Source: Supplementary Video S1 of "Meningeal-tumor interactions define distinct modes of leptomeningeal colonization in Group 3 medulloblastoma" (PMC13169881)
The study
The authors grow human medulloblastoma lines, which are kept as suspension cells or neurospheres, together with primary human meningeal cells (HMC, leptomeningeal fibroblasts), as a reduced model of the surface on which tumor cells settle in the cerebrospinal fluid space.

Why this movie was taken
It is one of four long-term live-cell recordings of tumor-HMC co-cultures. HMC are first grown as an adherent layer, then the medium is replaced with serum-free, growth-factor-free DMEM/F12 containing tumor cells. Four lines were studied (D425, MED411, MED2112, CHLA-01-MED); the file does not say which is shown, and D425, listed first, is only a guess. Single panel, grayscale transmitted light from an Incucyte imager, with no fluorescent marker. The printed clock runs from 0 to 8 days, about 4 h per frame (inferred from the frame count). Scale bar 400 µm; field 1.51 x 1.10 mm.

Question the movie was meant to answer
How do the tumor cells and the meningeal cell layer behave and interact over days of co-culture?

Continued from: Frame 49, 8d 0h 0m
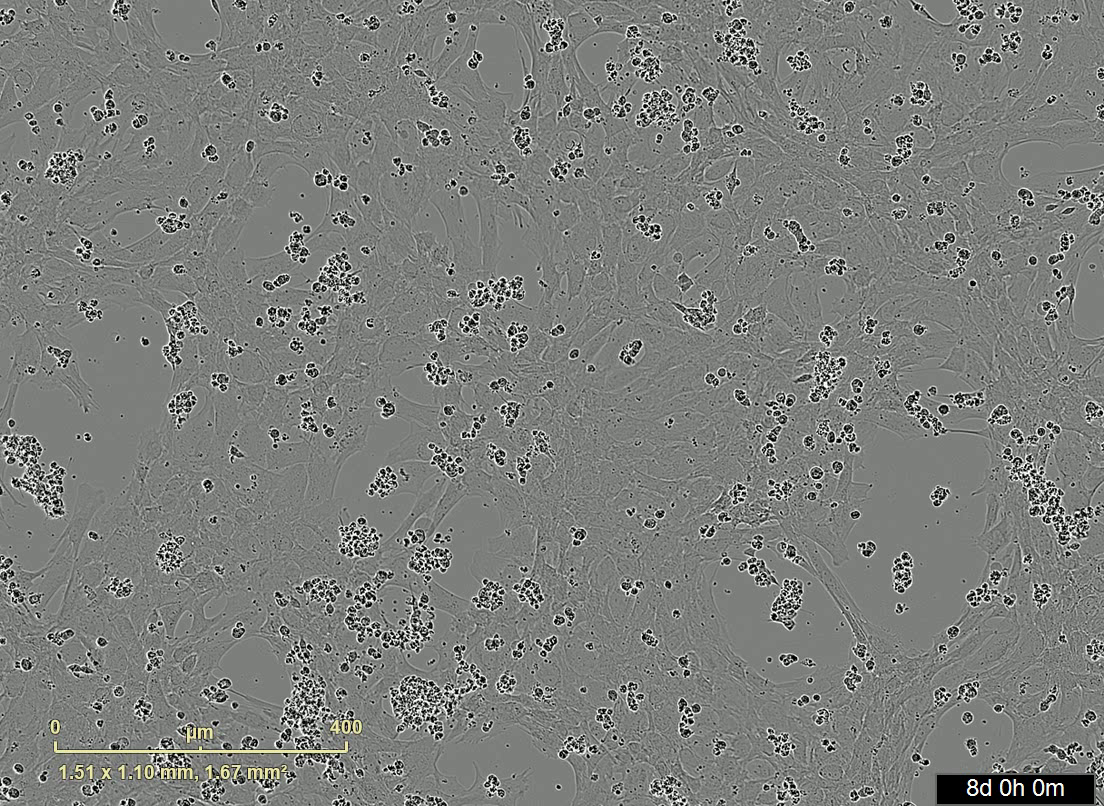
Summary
Meningeal fibroblasts (HMC) formed a thin, tensed sheet on which medulloblastoma cells settled, gripped and regrouped. HMC re-spread quickly, so bare substrate fell from about 16% of the field at 0d to 4% at 1d. A dark, stellate, retracted state then appeared in part of the layer (1d 12h to 2d 12h) and largely resolved by 3d, and bare substrate reached its minimum, under 1%, between 3d 8h and 4d. The sheet then reopened: about 1% bare at 5d, 2% at 6d, 3% at 7d and more than 6% at 8d, with concave rims and taut strands, probably as actomyosin tension exceeded adhesion. Most of the sheet survived to 8d.

Tumor clumps were loose at first. By 1d they had become deformable colonies, and they then fused, split, sent out processes and rounded up within 4 to 24 h, probably through competition between cell-cell adhesion and edge traction. After about 4d, single cells and small groups became more widespread. Tumor cover rose by nearly half between 8h and 1d 12h, before dark HMC were numerous enough to blur the estimate. From 3d to 8d it stayed within about 10% of one level, apart from a brief rise at 6d 20h. The gain was therefore early and was followed by a plateau; division, late settling and flattening cannot be separated.

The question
The movie answers the question partly. Tumor cells persist with the meningeal layer for eight days as mobile, cohesive colonies and scattered cells (1d 12h, 3d 8h, 8d), gaining ground mainly in the first two days. Some attachment is supported by stretched colonies and tapered cells (1d 4h, 6d 8h), but many groups stay round or move. HMC are not consistently cleared beneath colonies, and openings also appear without large colonies (5d 16h, 8d), so tumor-driven damage is not shown. Colonies also persist on bare substrate, so dependence on HMC is not shown either. The study's three other co-cultures differ: in two of them tumor cover at least doubles by 8d, while in the third it hardly changes before 5d. A late, widening loss of the sheet is seen in one of the three. Neither outcome is thus common to all the lines. Without single-culture controls or markers, the movie cannot establish whether HMC promote tumor growth or whether tumor cells cause the late retraction.

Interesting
First, HMC retracted and recovered (1d 12h to 3d). Dark, branched HMC also stand out near 2d in two of the other co-cultures, so a shared cause, such as adaptation to serum loss, is more likely than a property of one tumor line. The field jumps by about 20 µm between 1d 0h and 1d 4h in this and at least two other recordings, so the plate may have been handled, and a medium change cannot be excluded. I am fairly confident of the recovery, but not of its cause. Labelled HMC, cultured alone or with tumor-conditioned medium, would test it.

Second, colonies alternate between rounded and stretched forms, and the central-left bridge held for at least 12 h (6d 8h to 6d 20h) before gathering up by 7d 12h. This could reflect an adjustable balance between cadherin-type adhesion and integrin traction. The shape changes are clear; the molecules are a guess. Blocking each adhesion class or myosin II, with traction-force imaging, would test it.

Third, late openings became framed by taut HMC strands, both with and without colonies inside (7d 12h, 8d), and the two largest gaps account for much of the loss. Failing matrix grip could expose new surface to tumor cells. I am confident of the opening, moderately so of tension. Laser-cutting the strands, matrix staining and HMC-only controls would test it.

